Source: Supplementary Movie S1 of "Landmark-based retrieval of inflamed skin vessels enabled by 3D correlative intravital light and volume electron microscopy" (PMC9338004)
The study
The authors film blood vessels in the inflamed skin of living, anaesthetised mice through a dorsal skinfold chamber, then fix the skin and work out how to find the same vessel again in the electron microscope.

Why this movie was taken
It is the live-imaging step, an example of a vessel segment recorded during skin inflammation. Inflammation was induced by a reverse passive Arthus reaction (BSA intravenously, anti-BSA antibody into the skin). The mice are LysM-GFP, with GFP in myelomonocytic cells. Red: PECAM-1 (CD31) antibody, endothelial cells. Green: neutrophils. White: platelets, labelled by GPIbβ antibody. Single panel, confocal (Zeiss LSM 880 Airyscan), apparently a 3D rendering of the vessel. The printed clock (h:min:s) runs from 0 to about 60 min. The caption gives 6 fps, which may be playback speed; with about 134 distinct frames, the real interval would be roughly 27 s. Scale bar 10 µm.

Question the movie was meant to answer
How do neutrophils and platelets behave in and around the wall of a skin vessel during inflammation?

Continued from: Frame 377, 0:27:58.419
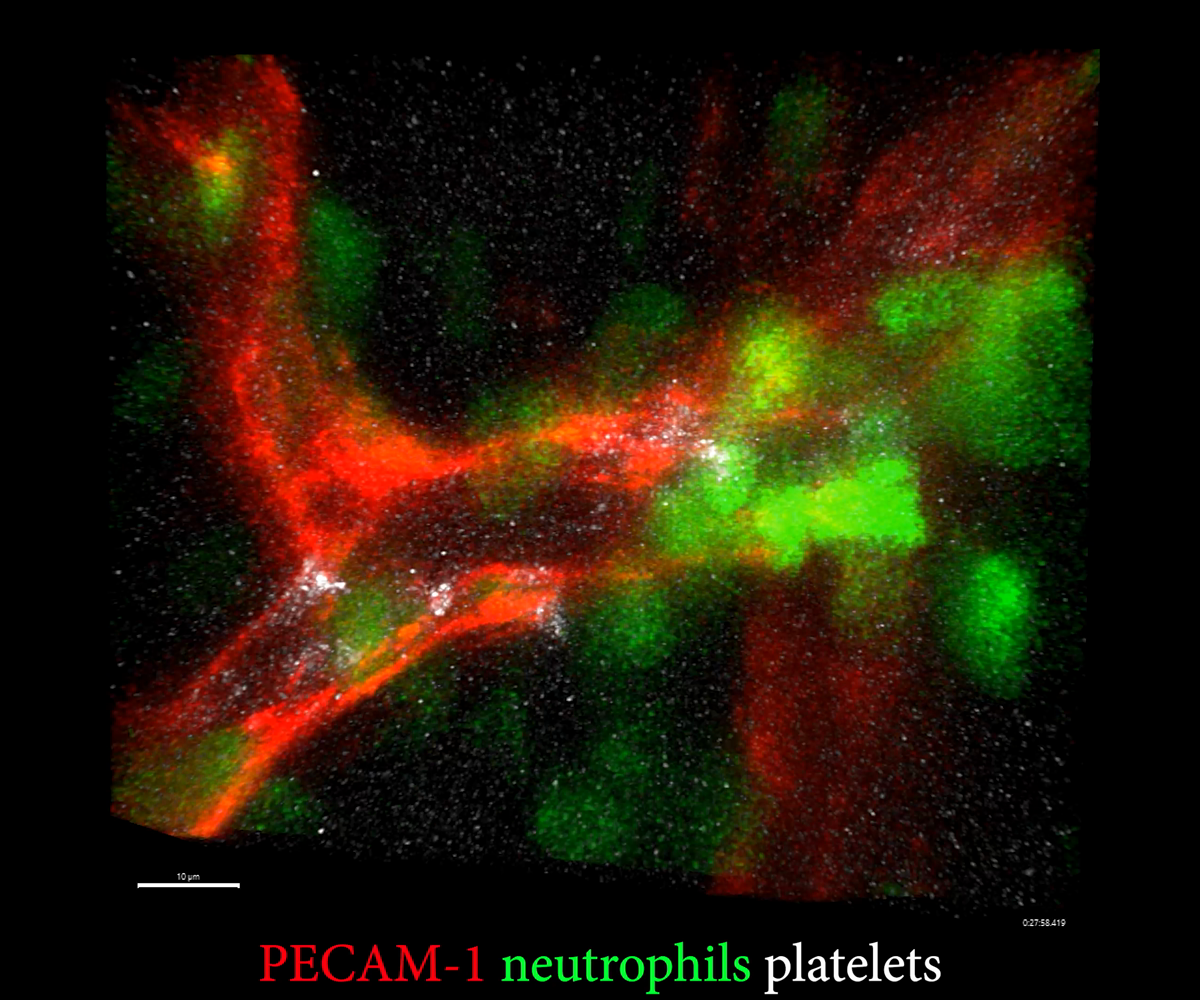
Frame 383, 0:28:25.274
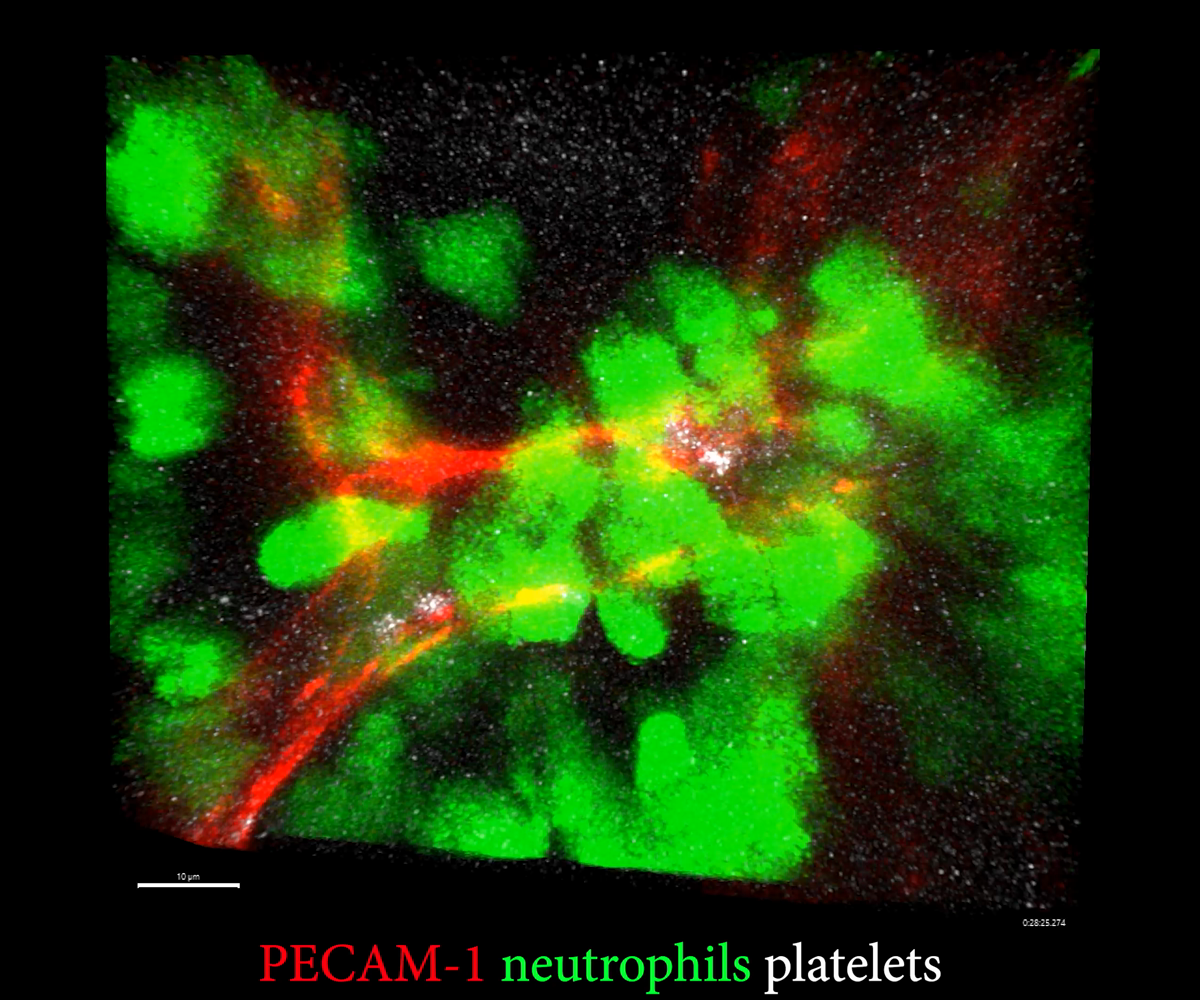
The vessel and surrounding tissue probably hold far more leukocytes than the earlier view revealed, rather than having recruited them all within 27 s. GFP-positive cells brighten or appear in every compartment at once. At the roughly 15 µm/min measured earlier, a cell would crawl only about 7 µm in this time, so a changed depth, brightness or recording break is likelier. Two platelet patches, at the branch point and on the lower wall of the opposite junction, stay almost in place, so this is the same vessel. My earlier accounts of thinning and refilling may therefore partly reflect which cells were detectable.

GFP-positive cells now overlap much of the main segment, and several extend across its PECAM-1 lines. One tapers to a narrow neck at a gap between two bright PECAM-1 stretches, its rounded body outside; another spans the wall at the opposite junction. Both shapes fit neutrophils squeezing through the endothelium, but without preceding frames their direction is unknown and projection overlap remains possible.

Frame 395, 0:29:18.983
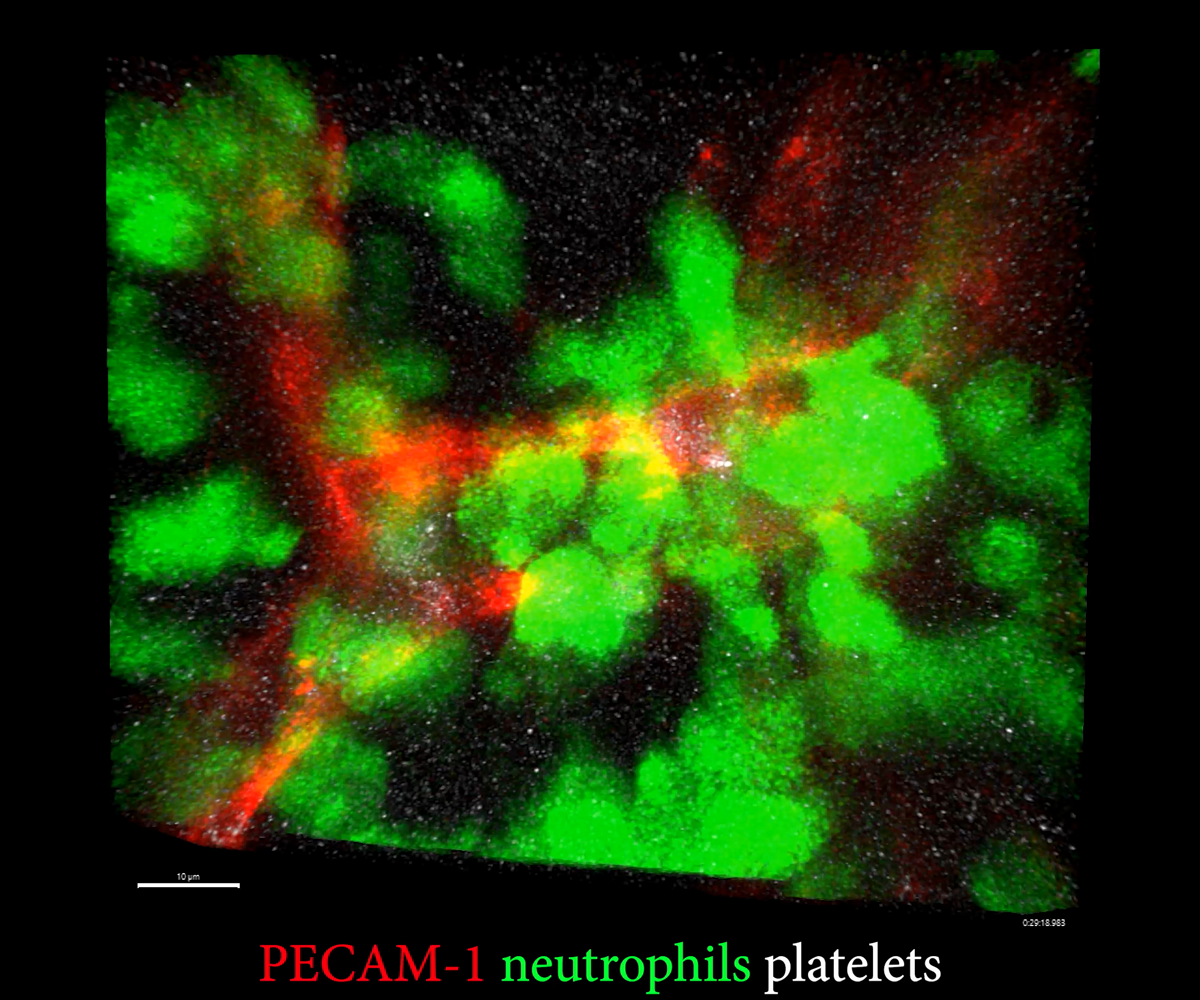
Leukocytes are now leaving through the wall at the opposite junction, and the direction of the spanning cell from my last note is outward. That GFP-positive cell overlapped PECAM-1 at 28:25, had drawn almost all its body outside by 28:52 and lies clear by 29:18. It advances at roughly 15 µm/min, matching a fast neutrophil, although a cell crawling off the outer surface could look similar. A dense platelet patch already sat at this corner of the wall at 27:58, before the leukocyte showed there; it is exposed again at 28:52 as the rear lets go, then looks more diffuse. Platelets were thus held at the site before the exit completed, though the leukocyte may have been there undetected; guiding or sealing is a guess.

The necked cell on the main segment no longer protrudes by 28:52, with platelets at that spot. It may have retracted or changed depth, so its shape did not prove exit. A larger cell then bulges nearby, where the PECAM-1 line stops abruptly, either displaced or hidden.

At the branch's far wall, two rounded GFP-positive bodies align across the PECAM-1 edge, resembling one cell squeezing through or two in file. The branch-point platelet patch shrinks but persists.

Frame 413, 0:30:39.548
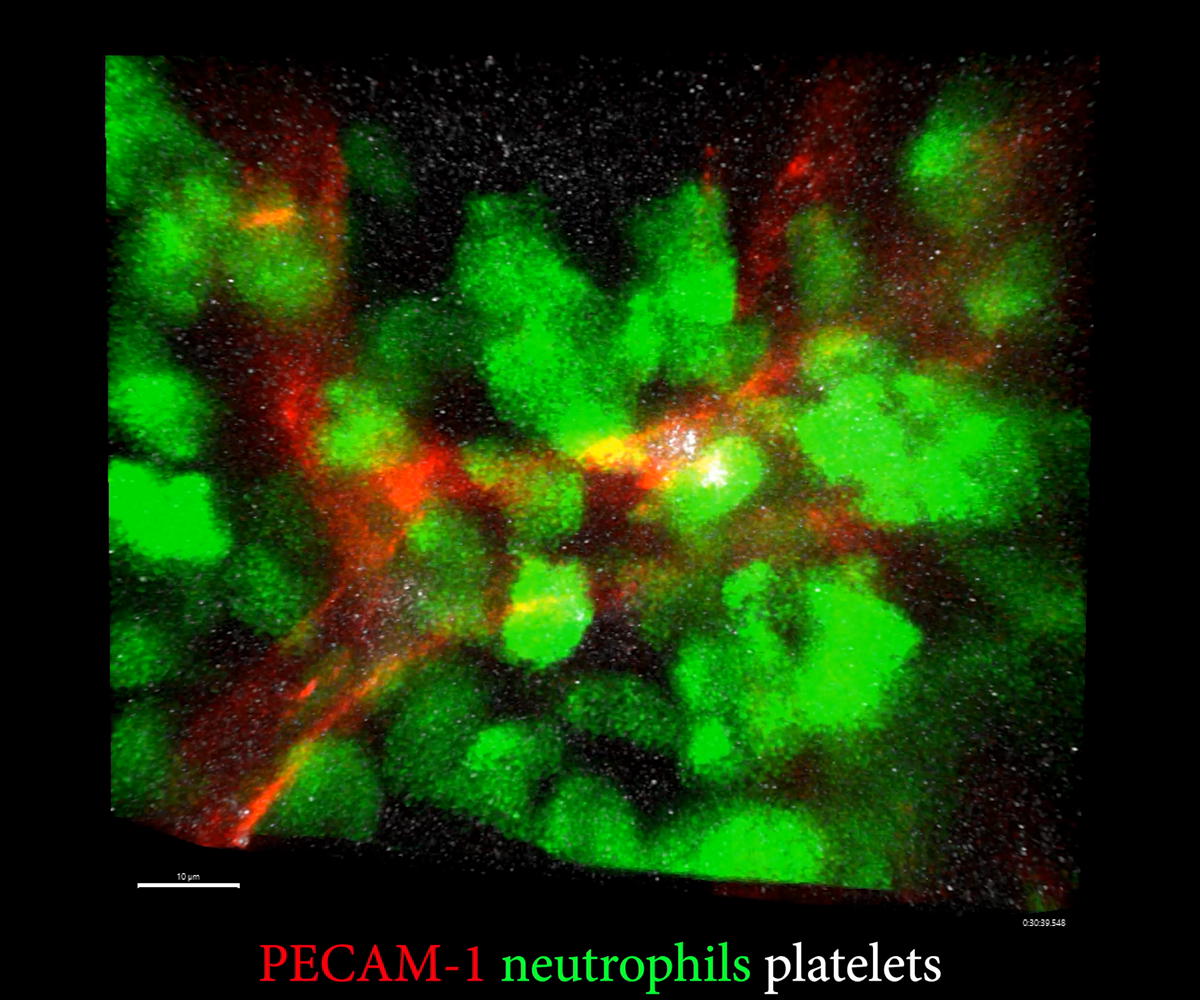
Platelets are now adhering more strongly at the branch point, reversing the shrinkage I described. By 30:12 two dense GPIbβ-positive foci appear, and both remain at 30:39: one on the PECAM-1-positive wall, the other over a rounded GFP-positive cell. Local activation may bind platelets to both endothelium and leukocyte, but no occlusive thrombus is visible.

Leukocytes in the main segment thin out while GFP-positive cells build up outside its upper wall. A cell there widens against the PECAM-1 line as a tissue cell extends toward it, so the cluster probably combines exit with arrivals from tissue. Nearby, an elongated cell pulls clear of the wall by 29:45, fitting completed exit or detachment.

At the opposite wall, the bulging cell flattens, then rounds up with PECAM-1 crossing its body, so the apparent break was probably concealment. Most of it lies outside, but it has not left. Beyond the branch's far wall, the two aligned bodies give way to a larger, lobed group, compatible with exit plus tissue convergence.

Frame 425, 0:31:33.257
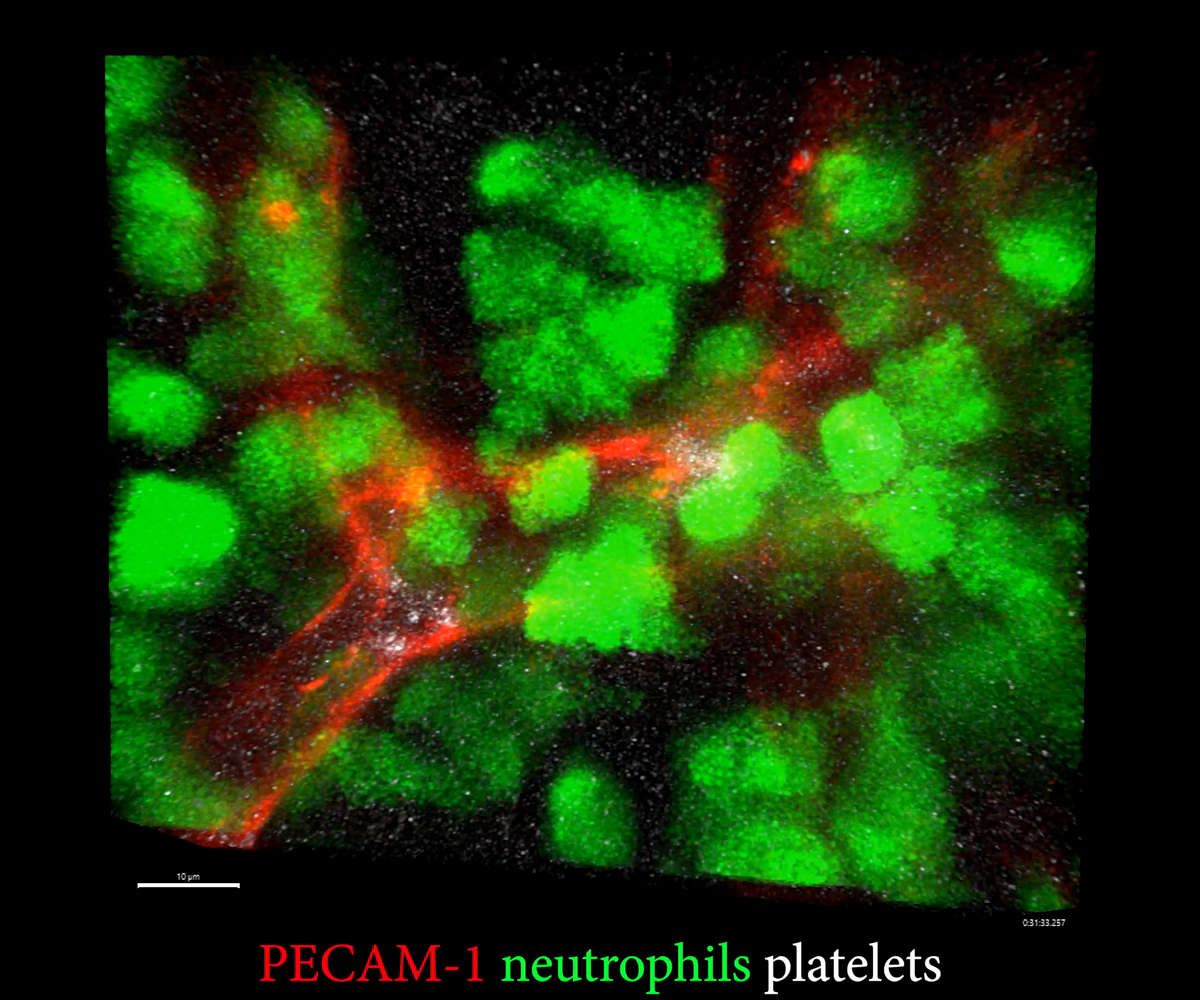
Leukocytes outside the vessel are now dispersing. Above the main segment, the GFP-positive mass pressed against the PECAM-1 line at 30:39 retains only a thin contact by 31:06. By 31:33 most of it lies clear as several cells, leaving a continuous PECAM-1 line, which fits rear release after exit or detachment from the outer surface. The lobed group beyond the branch's far wall separates into individual cells by 31:06, and the space is nearly empty by 31:33. That argues against a stable swarm, though a slight depth shift may exaggerate the loss.

At the opposite wall, the bulging cell broadens outward while its vessel-side end still overlaps PECAM-1. This could be spreading during exit, but a nearby curved tissue cell vanishes as it widens and may have joined it.

Platelets at the branch point lose their dense leukocyte-associated focus, leaving a looser patch between wall and leukocyte. A brighter patch develops at the opposite junction by 31:33, so adhesion remains local and reversible, without visible occlusion.

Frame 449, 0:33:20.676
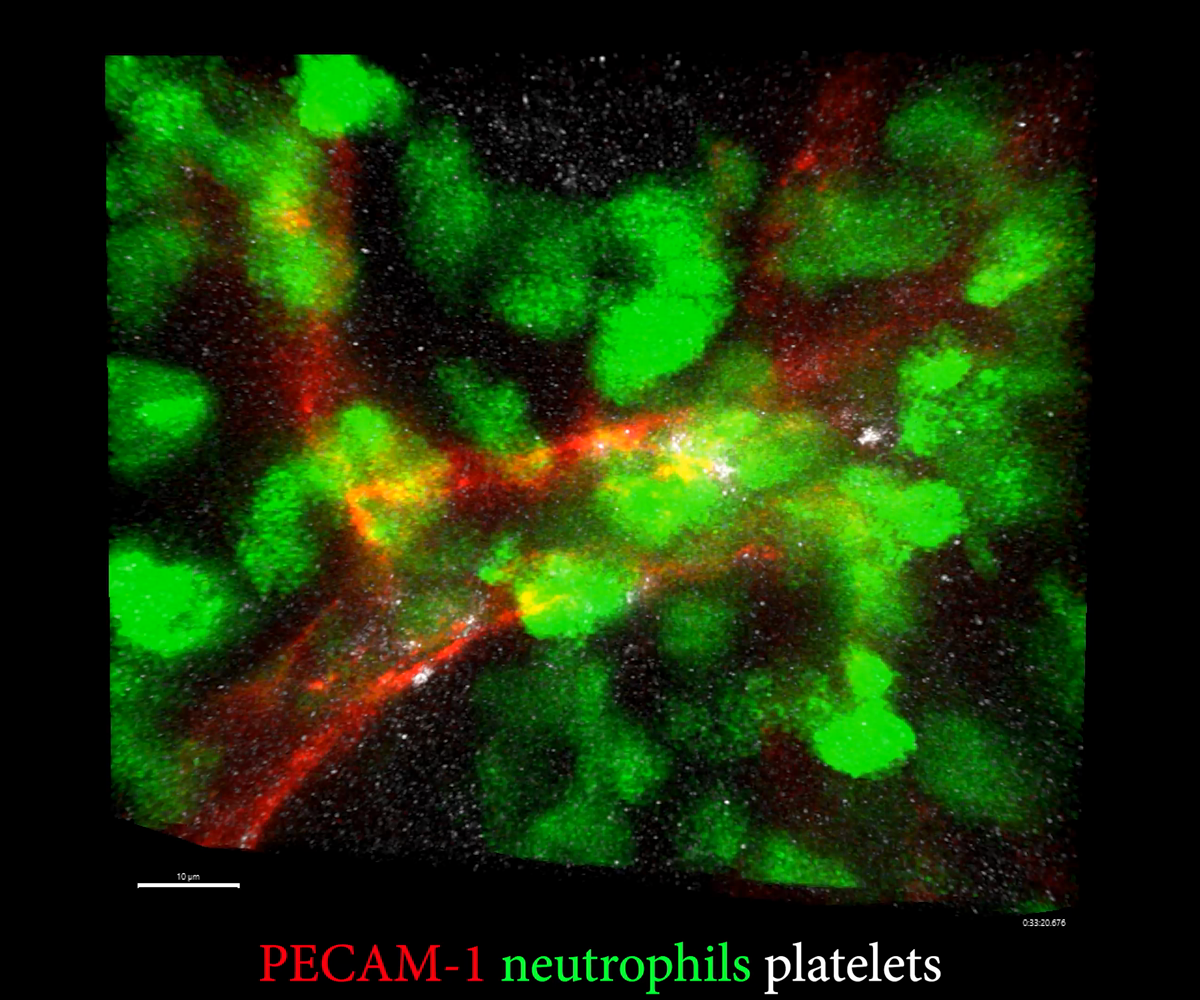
Leukocytes inside the branch point are now changing from rounded to spread shapes, as expected of adherent cells gripping and crawling on endothelium. Two rounded GFP-positive bodies beside the platelet patch lengthen along the main segment's wall by 32:27 and largely overlap PECAM-1 by 33:20, without a visible crossing. Platelets form a dense focus over a neighbouring rounded leukocyte at 32:13. As that cell shifts or joins the adjacent cluster, GPIbβ signal stays nearby and condenses again by 33:20, so these platelets were probably held partly by the wall.

That leukocyte cluster swells, then by 33:20 a strand reaches toward a bright tissue cell. This could be outward movement, or separate cells aligned in projection.

At the opposite wall, the bulging cell loses much of its outer part but stays on PECAM-1. It may have retracted, or a second cell may have separated, so my reading of spreading during exit remains unproven.

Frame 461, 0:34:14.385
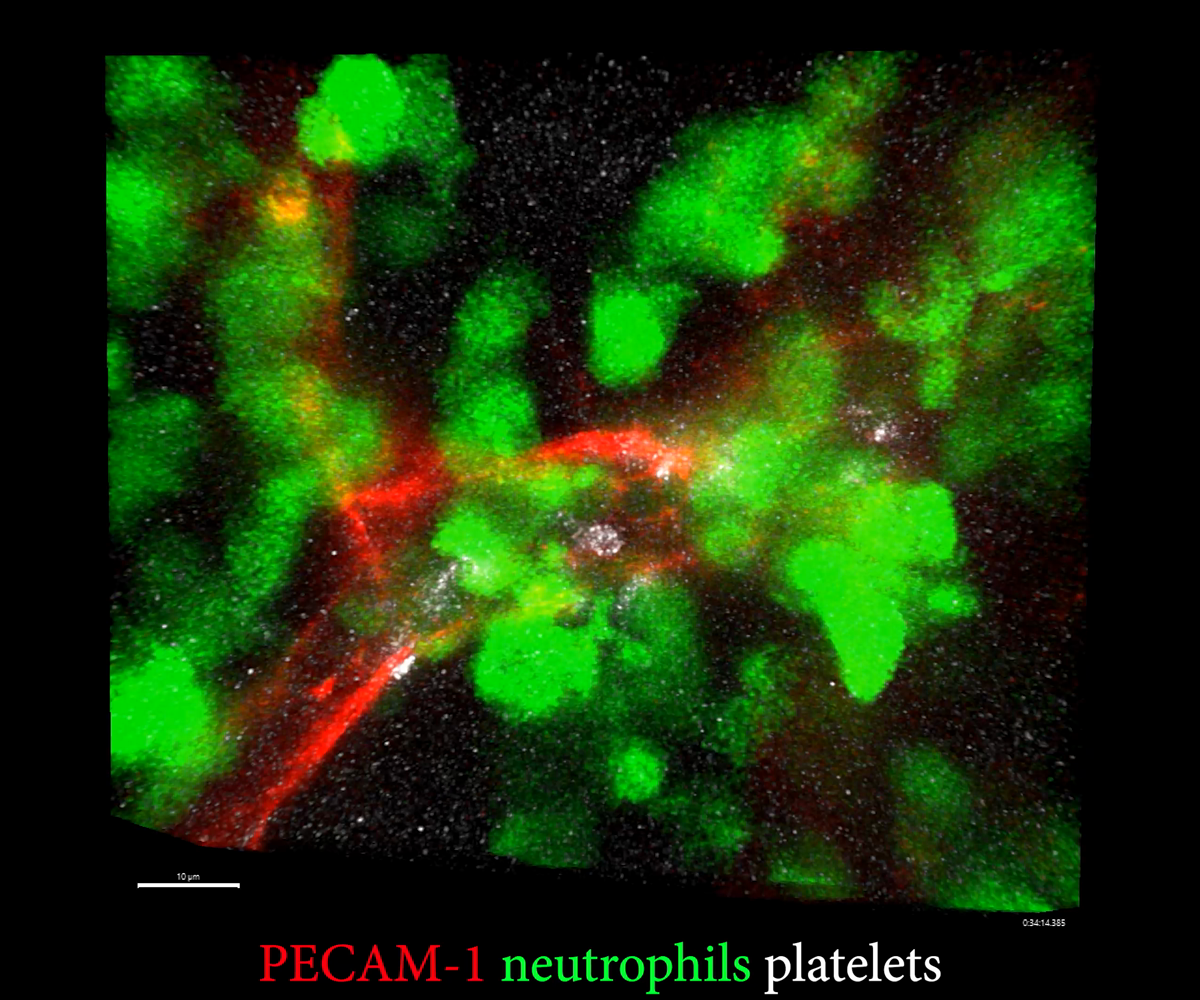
A leukocyte now appears to complete its exit through the opposite wall, in support of my earlier reading of spreading during exit. At 33:20 the bulging GFP-positive cell still overlaps PECAM-1; by 33:47 small lobes protrude outside, and by 34:14 a rounded body about 12 µm across lies mostly beyond the wall, with weaker GFP left at the PECAM-1 line. This fits a neutrophil pushing lobes through a narrow opening and refilling its body outside, though an arriving tissue cell could have contributed.

Beyond the branch's far wall, the strand becomes a bright wedge as the tissue cell's rear shifts about 7 µm toward the vessel. That favours movement toward the cluster over the outward movement I suggested.

At the opposite junction, GFP-positive cells shift toward the upper arm, uncovering continuous PECAM-1. The main segment also thins out, and a compact platelet patch appears over its lumen. Another overlies a leukocyte nearby, while platelets spread along the lower arm at 33:47 are mostly gone by 34:14, so adhesion there is brief.

